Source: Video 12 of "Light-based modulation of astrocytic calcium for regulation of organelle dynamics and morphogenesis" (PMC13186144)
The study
The authors use mercury lamp light to evoke calcium signals in cultured primary rat cortical astrocytes, and film organelles in the astrocyte processes at the same time.

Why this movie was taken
It is one of a series in which different organelles are filmed under the same brief lamp protocol (4 s, 7.3–9 mW, GFP filter set), used to produce local calcium spikes. Here the organelles are peroxisomes, marked with PEX3 (magenta; the legend lists PEX3-HaloTag and PEX3-mCherry for two panels, probably the HaloTag version here). Green is the calcium probe GCaMP6f, brighter when calcium rises. White is where the two colours overlap. The colours are as given in the caption; the frames do not label them. Single panel, live Airyscan Fast imaging at 0.5-s intervals; the printed clock runs from 12 s to 84 s. When the lamp was on relative to this clock is not stated. Scale bar 5 µm.

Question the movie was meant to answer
How do peroxisomes behave in the astrocyte during local calcium spikes, and is there any relation between their movement and the calcium signal?

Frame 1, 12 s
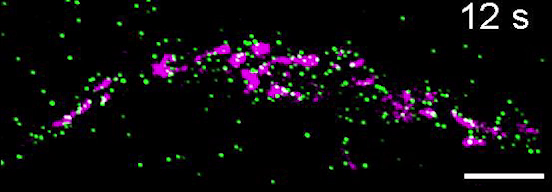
This is a stretch of one cultured astrocyte process, about 37 µm long, containing peroxisomes that oxidise fatty acids and detoxify peroxide. PEX3, a membrane protein needed for peroxisome assembly, marks these organelles. In mammalian cells generally, most peroxisomes jiggle in place, tethered partly to the ER, while only about 5% run along microtubules on kinesin or dynein (PMC5888202, in cultured cells). Astrocyte calcium is normally kept low by pumps and rises locally when the ER releases it or channels admit it. Micromolar calcium can halt mitochondria by loosening the adaptor Miro1 from kinesin (PMC2670979). Miro1 is also found on peroxisomes (PMC5888202), so a local spike could plausibly alter their movement; the lamp pulse is meant to test this.

At 12 s the process appears to be near calcium rest: GCaMP6f gives only scattered dots. They are about ten times denser inside the process than outside, so most of the inside dots probably report resting probe rather than pure detection noise, but single dots are too erratic to be called calcium microdomains. White overlaps therefore do not establish calcium release at peroxisomes. The PEX3 compartment is unevenly distributed, with crowded clumps and elongated elements in the middle, smaller pieces further along and gaps between. The clumps are probably several unresolved peroxisomes, though PEX3 overexpression can itself promote clustering. One frame cannot show which are moving, or whether the lamp has already fired.

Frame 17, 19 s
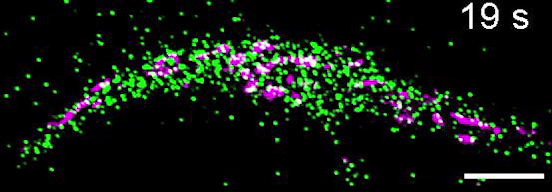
The astrocyte process now fires a calcium rise. Through 18 s, GCaMP6f stayed sparse and flickering, which supports the earlier reading of near-resting calcium; within about a second, dense signal fills the cytosol between peroxisomes. The rise has an order: half a second ago the narrowing arm and the stretch next to it had already gone to more than half of their present signal, while the broad middle had only begun and the tapering end was still at rest. Now the middle has caught up and the tapering end remains weakest. The surroundings stay mostly sparse, which argues against stray lamp light. Calcium probably enters the cytosol by ER release through IP3 receptors: in this study's companion film, lamp-evoked signals are reported lost in astrocytes without these receptors. Release that recruits neighbouring receptors would carry the signal from the arm inward, although a half-second step resolves only the order, not a moving front.

The peroxisomes had mostly been jiggling and changing outline before the rise, with their main clusters and rows holding position, and they are in much the same places at its onset. No long-range run or abrupt relocation is evident. More PEX3 overlaps GCaMP6f simply because the surrounding cytosol has brightened, so this does not show calcium entering peroxisomes. Any effect on movement must be judged afterwards.

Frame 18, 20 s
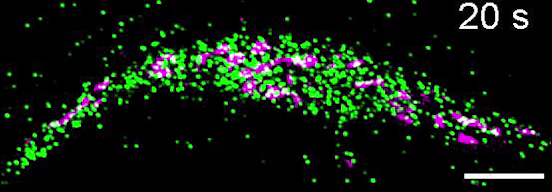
The astrocyte reaches the top of this calcium rise. GCaMP6f is denser than half a second ago through the middle and now in the tapering end too, which is still weaker and rose last, so the response is uneven along the process. The tip of the narrowing arm, which began to rise together with the arm at the start, is now crowded over its last few micrometres. Calcium diffusing along the process, or IP3 receptors releasing more as calcium reaches them, would both fit the late filling of the tapering end.

The peroxisomes stay put as calcium rises around them. The main clumps, and even a small isolated peroxisome between the two central rows, keep their positions while their outlines change. PEX3 now looks more continuous between neighbouring clumps, probably from slight shifts or elongation of adjacent peroxisomes; one frame does not show fusion. Because few were travelling beforehand, this stability does not show that calcium arrests them, but the rise has not triggered any obvious run within this second.

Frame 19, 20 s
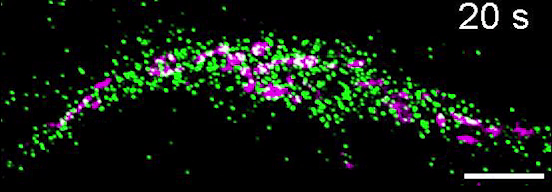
The astrocyte process is still holding calcium well above rest, but GCaMP6f has begun to ease, more in the narrowing arm and the tapering end than in the stretch between them. The arm's tip has lost about half of its crowded signal yet stays about three times above its resting level, so it did take part in the rise, and the drop within one step may be partly chance in so few dots. Pumps returning calcium to the ER or out of the cell could be starting to outweigh entry, though one step cannot prove a decline. GCaMP6f takes a few tenths of a second to dim, so part of the remaining signal could be probe lag.

The peroxisomes remain in place. In the lower central cluster, a curved PEX3-marked tail now appears as a compact piece separated from the main clump, at almost the same position. A peroxisome probably tilted or shortened there; division is not shown. Such small rearrangements also occurred before the rise, so nothing yet links them to calcium.

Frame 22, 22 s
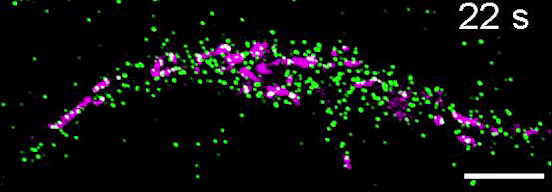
The astrocyte is now clearing its calcium: GCaMP6f thins along most of the process between 21 and 22 s, about two seconds after the rise, although the middle and the broader side toward the tapering end still hold more signal than the narrowing arm. Release or entry has probably slackened, letting SERCA pumps refill the ER and plasma-membrane pumps and exchangers export the rest. Probe lag means calcium itself may have fallen earlier. The arm's tip crowded again at 21 s before thinning, so its earlier dip was not lasting recovery.

The peroxisomes keep their rows and clusters as calcium falls, and no long run begins. In the lower central cluster, the piece that had looked separate is again continuous with the main clump, which favours tilting or changing contact over division. White overlap shrinks while PEX3 persists, supporting the view that it mainly tracked cytosolic calcium. Small rearrangements continue through both rise and decline, with no clear calcium dependence.

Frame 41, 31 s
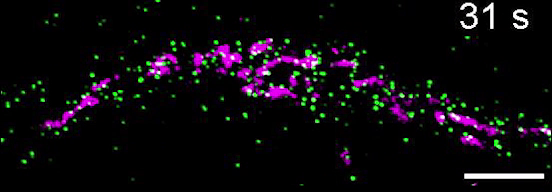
The astrocyte process brings calcium back almost to rest by 23 s and then fires a second, smaller rise. At 24 s GCaMP6f thickens first through the broad middle, and half a second later in the narrowing arm, the reverse of the first rise, in which the arm led; it reaches about half of the first rise's height and is back near rest by about 29 s. Because the surroundings do not brighten with it, this is probably a real rebound. Renewed IP3-receptor release before the stores or receptors had recovered fully could explain its size, as could brief influx; the changed order suggests that more than one place along the process can start a rise.

The peroxisomes keep their territories through both rises and the recovery. One rod beside the central rows appears as two pieces at 26 s and one again by 28 s, suggesting neighbours shifting contact or one bending, rather than division. A small PEX3-marked piece shows briefly beyond the row in the narrowing arm at 24 s. By 31 s, central peroxisomes align into a more continuous arch, a local rearrangement without any long run. Shape changes persist as calcium falls, so there is still no clear arrest or release of movement tied to the signal.

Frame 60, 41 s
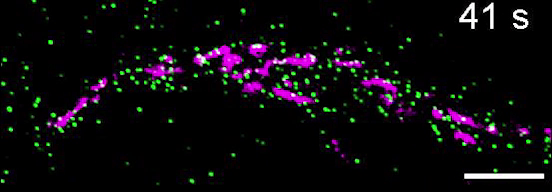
The astrocyte stays near calcium rest for these ten seconds. GCaMP6f remains a flickering scatter with no dense, process-wide rise like those at 19 and 24 s, so release and entry are probably low and matched by pumps.

The peroxisomes keep remodelling in this quiet cytosol. The lower central cluster, which has put out and drawn in a short tail since before the first spike, is most compact at 36 s, about 2 µm across. It then lengthens at 37–38 s, shortens briefly at 39 s and by 41 s is an oblique rod about 2.5–3 µm long, its centre roughly 1 µm further along toward the tapering end. Microtubule motors or ER contacts could be pulling it, or clustered peroxisomes could be aligning. Further along, separate pieces form a hooked element.

A small peroxisome apart from the main process thins into a thread at 38 s and appears as two faint spots by 41 s; fission is possible, but so is partial loss of focus. Rearrangement without a calcium rise suggests it needs no ongoing spike, though a delayed effect remains possible.

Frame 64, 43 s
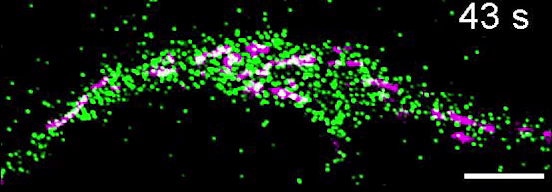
The astrocyte fires another process-wide calcium rise after about a dozen quiet seconds. GCaMP6f first thickens slightly in the narrowing arm and its tip at 42 s, then in the arm and middle half a second later while the tapering end is still at rest, and by 43 s it crowds most of the cytosol, again weakest in the tapering end. This repeats the order of the 19 s rise, arm early and tapering end last, though the arm's lead is smaller here. Calcium-sensitive IP3 receptors would explain slow recruitment followed by a sharp rise, as ER release promotes further release. Because the lamp timing is unknown, this could be evoked or a spontaneous repeat.

Calcium signal now also reaches toward the outlying peroxisome. GCaMP6f dots have been denser along this line than in the surroundings even at rest, so the peroxisome probably lies in a thin side branch of this astrocyte. Its two spots rejoin as a thread at 42 s, which weakens the fission reading.

The peroxisomes hold their rows, and the newly formed oblique rod keeps its place. A gap in the upper central row opens and closes before the main rise, so calcium's onset again brings no visible run or relocation.

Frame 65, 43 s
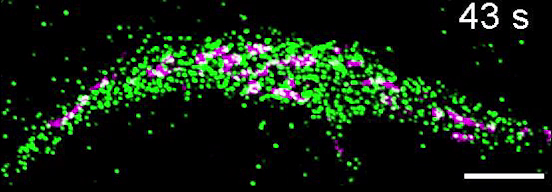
The astrocyte is still adding calcium half a second into this rise. GCaMP6f becomes denser through most of the middle and at the arm's tip, while the arm's shaft has already levelled off. The tapering end, which a moment ago was only partly filled, gains clearly but still lags the centre. Entry or release therefore still outpaces the pumps in most of the process. The late filling of the tapering end could reflect calcium diffusing from the middle, IP3 receptors being recruited there, or a weaker local response that took longer to show. The side branch holds only a few dots in any one frame, but it carries several times its resting signal through 43 s, so it probably shares in the rise.

The peroxisomes stay where they were. The oblique rod, the small piece beside it and the elements in the tapering end all keep position within their usual jiggle. A short piece beyond the upper central row loses distinct PEX3 signal, but dense GCaMP6f overlap or slight defocus could hide it, so this does not show movement.

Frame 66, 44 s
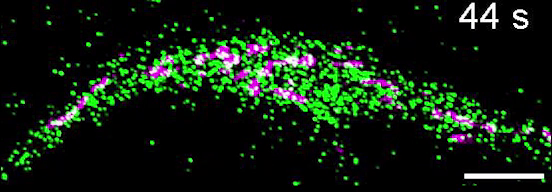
The astrocyte's calcium rise has stopped building in the middle and begins to ease on the narrowing arm's side, while the tapering end is still gaining. GCaMP6f is a little less crowded from the arm through most of the middle; the cytosol near the base of the presumed side branch is densest, and the far tapering end rises by about another fifth. The tapering end therefore tops out about half a second after the middle, which fits calcium or release spreading toward it rather than one simultaneous event. Pumps may be catching up sooner where the rise began.

The peroxisomes still hold their territories. The short piece beyond the upper central row, which had lost distinct PEX3 signal, shows again at the same place, now nearly continuous with the neighbouring rod, so overlap with GCaMP6f or slight defocus probably hid it. Near the centre, PEX3 bridges the upper row and lower cluster more fully, probably because neighbours shifted contact. The oblique rod stays put, so peak calcium again triggers no visible run.

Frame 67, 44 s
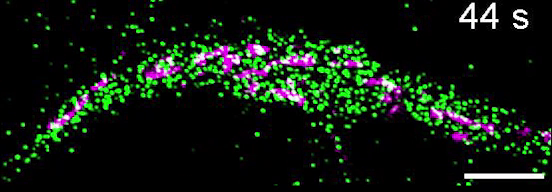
The astrocyte is now lowering its calcium, which supports the earlier hint that the rise had peaked. GCaMP6f thins most in the broad region at the base of the presumed side branch, where dense patches break into separate dots within half a second; the rest of the middle, the arm's tip and the far tapering end also lose signal. The arm's shaft and the broad flank toward the tapering end change least. Release in the broad region has probably slackened so that pumps and diffusion now outweigh it. The side branch's base therefore did not sustain release for long, although a brief clustering of detected signal could have exaggerated both the patch and its loss.

The peroxisomes hold their rows as calcium falls. Near the centre, the bridge between upper row and lower cluster loosens, leaving a slanting rod joined to the upper row. The short piece beyond that row separates again from its neighbour. These reversals favour shifting contacts over fusion or division, and the oblique rod again keeps its place.

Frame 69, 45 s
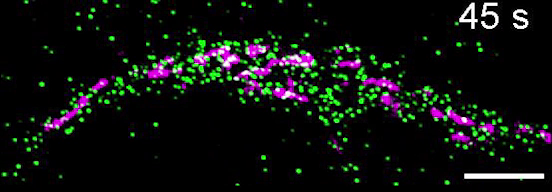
The astrocyte is clearing this calcium rise quickly. GCaMP6f thins along the whole process within about a second, the narrowing arm and tapering end dropping in the first half second and the broad middle in the last. By 45 s every region has lost about two thirds to three quarters of its rise, so the regions end nearly level and the arm still holds about twice its resting signal. Release or entry has probably largely stopped, leaving SERCA and plasma-membrane extrusion to dominate. Thin regions have more membrane per volume, but the similar end point shows no strong advantage for them here. The fall begins within about two seconds of the rise, much as after the 19 s rise, so a similar shut-off may be at work.

The peroxisomes stay in place as calcium drops. An upright piece on the lower central cluster, overlapped by GCaMP6f at 44 s, now shows as PEX3 alone at the same spot. In the tapering end, one row separates into pieces and partly closes up again, which fits shifting contacts. No run follows the calcium fall.

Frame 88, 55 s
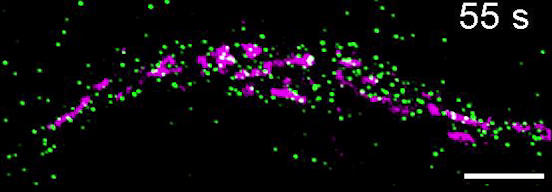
The astrocyte brings calcium down to within about a tenth of the spike's height by 48 s, then clears the remainder slowly. There is no rebound like the one at 24 s, but between 50 and 54 s GCaMP6f outside the peroxisomes stays slightly above its earlier resting level, by only about 5% of the spike, while the surroundings do not change. Pumps probably keep just ahead of a small remaining release or entry.

In this nearly quiet cytosol, the peroxisomes make their clearest directed movement so far. Beyond the upper central row, two neighbouring elements first lie in an oblique line. Between 50 and 53 s the upper one stretches about 1.5 to 2 µm toward the centre, hooking beneath the adjacent rod. By 55 s its bulk has shrunk to a small piece, and a thin PEX3 thread about 5 µm long reaches to the lower element. A microtubule motor pulling out a membrane tubule would fit; several thin peroxisomes lining up, or fusion, cannot be excluded.

The larger rearrangements before 41 s also came between spikes. That is compatible with movement being freer at low calcium, but two episodes cannot show it. The oblique rod in the lower central cluster stays put.

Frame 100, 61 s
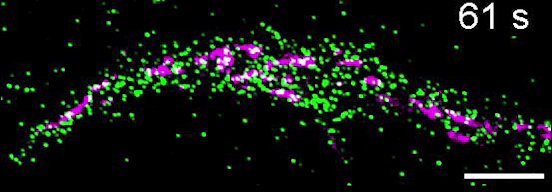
The astrocyte fires another process-wide calcium rise, about 18 s after the one at 43 s. GCaMP6f stays sparse to 59 s and thickens slightly in the middle and tapering end at 60 s. By 61 s the arm, the middle and the side branch's base have gone to well over half of what a full rise reached before, the tapering end less. This time the arm does not lead, so the starting place differs from the 19 and 43 s rises, as if several sites can trigger release. Partly refilled ER stores could support such repeats.

The peroxisomal thread keeps travelling through this interval. Its material gathers in the lower element by 56 s, and its front moves towards the tapering end and joins the neighbouring row by 58 s. Its trailing end follows, leaving a faint piece behind and covering nearly 2 µm between 59 and 60 s as calcium begins to climb, and is still closing on the row at 61 s. Speeds of this order exceed the 0.24 µm/s used elsewhere to pick out microtubule-driven peroxisomes (PMC5888202), so a motor is the likely puller. What looks like thinning of the joined stretch is mainly this trailing end being drawn in, though part of it may be the thread detaching from the piece left behind. The oblique rod stays put.

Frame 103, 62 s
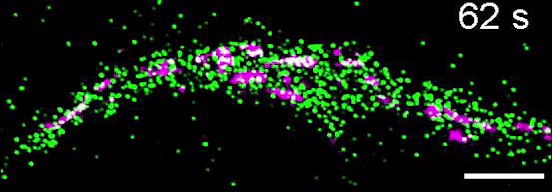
The astrocyte is still adding calcium through this second, so release or entry continues to outpace the pumps. GCaMP6f fills the broad middle first, by about half a second in, then crowds the narrowing arm's tip and the tapering end by 62 s. The tapering end again fills late, as at 43 s, which hints at a reproducible order: diffusion from the middle, or slower recruitment of IP3 receptors there, would both fit. Signal also fills the base of the side branch and briefly lines up along it past the outlying peroxisome, strengthening the view that the branch belongs to this cell.

Most peroxisomes keep their places as calcium builds: the oblique rod, the upper central row and the small piece beyond it barely shift. The travelling thread is the exception. Its trailing end advances about another 1 µm toward the tapering end between 61 and 62 s, at roughly 0.7 µm/s, and gathers into a compact body at the end of the neighbouring row. A movement already under way is therefore not stopped by this calcium rise, at least before its peak. In the tapering end, the lowest element shortens from a rod to a compact body without leaving its spot, probably by tilting or contracting. No new run starts.

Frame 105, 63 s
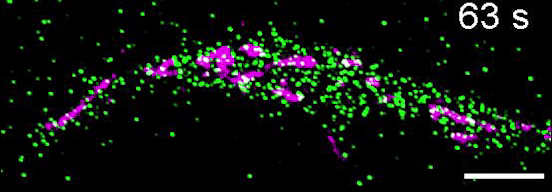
The astrocyte has passed the peak of this rise and is already clearing calcium, about two seconds after it began, much as in the earlier spikes. GCaMP6f thins first at the narrowing arm's tip, then along the rest of the arm, which is nearly bare by 63 s. The broad middle thins more gradually, and the tapering end still holds moderate signal. Release or entry has probably slackened so that pumps prevail. The tapering end filled last and now empties last, unlike at 45 s, so thinness alone probably does not set clearance speed; late filling or continuing local release could contribute.

The withdrawn thread comes to rest by 63 s as a compact body against the neighbouring row. It stops close to the calcium peak, but it has also run its length into that row, so arrest by calcium and simple arrival cannot be told apart. The other peroxisomes keep their territories while changing shape. The lowest element in the tapering end is a rod again, so its shortening was reversible and favours tilting. The arm's row closes its gap, and the side-branch peroxisome reappears as a thread roughly 2 µm long, by refocusing or elongation. No new run begins.

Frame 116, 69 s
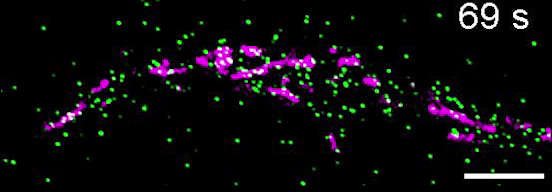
The astrocyte completes its recovery from the 61 s rise, most of it fast: GCaMP6f drops steeply between 63 and 64 s, then thins more slowly to a sparse scatter by 69 s. The tapering end loses its moderate signal in that same first second, so any late local release there was brief. Unlike after the 19 s spike, no process-wide rebound appears, so pumps probably keep ahead of entry while the ER refills.

The peroxisomes remodel locally as calcium falls. The upper central row and a neighbouring element in the lower cluster link into a slanting strand about 5 µm long, clearly continuous by 67 s. The arm's row, continuous until 66 s, opens a gap that persists to 69 s. Shifting contacts or separating neighbours fit; fusion or division is unproven. No long run starts.

White overlap lingers on a central PEX3 clump despite sparse cytosolic signal, so overlap does not simply follow cytosolic calcium as earlier suggested; channel bleed-through is possible.

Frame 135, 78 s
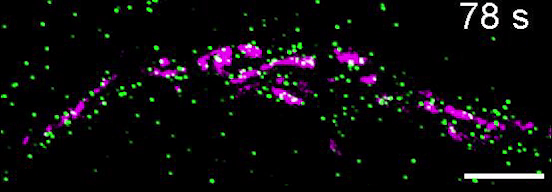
The astrocyte stays at calcium rest throughout these nine seconds: GCaMP6f fluctuates no more than in the earlier quiet stretches, so pumps balance any small leak.

In this quiet cytosol one peroxisome makes the clearest run of the movie. At 74 s a PEX3-marked rod nearly 3 µm long peels off the slanting strand near its junction with the upper central row. It passes above the lower cluster at 75 s and moves on toward the tapering end, thinning or losing focus at 76 s, until it reaches the small faint element further along at 77 s. It covers about 5 µm in 2.5 s, roughly 2 µm/s, far above jiggling and well within motor-driven movement; the direction of the microtubules, and so the motor, is unknown. The last two positions are faint, so the end of the run is less certain than its start.

The strand parts at 75 s, just as the rod leaves, and looks continuous again by 78 s, so its pieces were probably touching neighbours rather than stably fused. In the narrowing arm, the inner end of the row has drawn outward and the gap varies, and by 78 s a distinct piece lies about 1 µm beyond the row's outer end, suggesting sliding or stretching along microtubules; a similar piece showed there briefly at 24 s. None of these changes needs an ongoing calcium spike.

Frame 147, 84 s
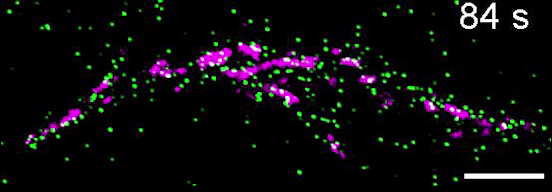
The astrocyte stays at calcium rest to the end. GCaMP6f shows no rise about 20 s after the last spike: the whole process stays within its resting range, and a slight thickening at the side branch's base at 82 s is no larger than chance flicker. The series of repeats has therefore lapsed by the end of the film, perhaps because the drive to IP3 receptors has faded or the receptors or stores have not recovered.

The peroxisomes keep remodelling in place. The strand linking the upper central row to the lower cluster parts by 80 s and is continuous again at 84 s, again favouring shifting contacts. Beyond that row, an element thickens and tilts at 79 s until it touches a small peroxisome that has sat near it since the start; by 82 s the two are separate again, so this is contact and parting rather than fission. In the narrowing arm, the outer piece stays beyond the row, about 1.5 to 2 µm further out than the row's end at the start.

Across the movie, peroxisomes change shape during both spikes and rest. The fastest run comes at rest, but the withdrawing thread kept moving while calcium rose at 60–62 s. No consistent coupling is visible, and so few events cannot exclude a subtle effect.

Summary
Astrocytes keep cytosolic calcium low with pumps, and brief release from the ER or entry across the membrane raises it. GCaMP6f shows this process leaving near-rest three times, at about 19, 43 and 61 s. Each rise filled most of the visible 37 µm and began falling after about two seconds. The first was followed by a rebound of about half its height at 24 s, and no further rise came by 84 s. IP3-receptor release followed by pumping would explain this shape. The movie itself does not identify the source, but this study's companion film reports lamp-evoked signals lost in astrocytes without IP3 receptors.

The PEX3-marked peroxisomes mostly held their territories while bending, stretching and changing contacts, as expected if most are tethered and only some are engaged by microtubule motors. They did this in both spikes and rest. Three larger movements stand out: an oblique rod formed at 36–41 s, a thread extended and then slid into a neighbouring row at 50–63 s, and a rod ran about 5 µm at 74–77 s.

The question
The movie answers this partly. During spikes, most peroxisomes stay within their rows and clusters, and none visibly starts a new run as calcium rises. The PEX3 pattern changes from frame to frame about as much in spikes as at rest, so there is no general arrest. The fastest run, about 2 µm/s at 74–77 s, happens at resting calcium, so movement needs no ongoing spike. The thread's trailing end, already moving, covers about another 1 µm while calcium climbs at 61–62 s and stops near the peak, where it also meets the next row. A calcium rise therefore does not halt movement at once; whether the peak did cannot be told. Slowing by calcium, or a delayed effect, remains possible because spikes are short and few peroxisomes travel. In the companion peroxisome film, too, a long run comes well after the single calcium spike. Unknown lamp timing and the lack of an unstimulated control prevent any claim about light.

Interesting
1. The rises do not all start in the same place. The narrowing arm leads at 19 s and, less clearly, at 43 s; the middle leads the 24 s rebound; no region clearly leads at 61 s; the tapering end is late in all three main rises. Several release sites that recruit each other could explain this. Intervals of 18–24 s could reflect store refilling or receptor recovery, but the companion film shows only one spike, so repeats are not obligatory. I am confident of the first rise's order, less of the others. Faster imaging with ER calcium recorded alongside, and IP3 receptors blocked, would test it.

2. A thin PEX3 thread reaches about 5 µm by 55 s, then slides into another row, its trailing end still moving as calcium rises. Peroxisomes may reach neighbours through motor-pulled tubules that tolerate a brief spike. Confidence is good for the movement, moderate for a single tubule, because aligned separate peroxisomes could look alike. Nocodazole, a matrix marker and photoactivation would separate traction, continuity and content exchange.

3. A rod peels off the central strand at 74 s and runs toward the tapering end, and in the narrowing arm a piece settles 1.5–2 µm further out from about 78 s. Both come late, 13–17 s after the last spike began. Delayed release of tethered peroxisomes by calcium is a possible link, but chance is as likely with so few events. Confidence in the run is high for its first 1.5 s and lower at its faint end. Longer three-dimensional tracking of many cells, with and without the lamp and with kinesin or dynein inhibited, would test it.

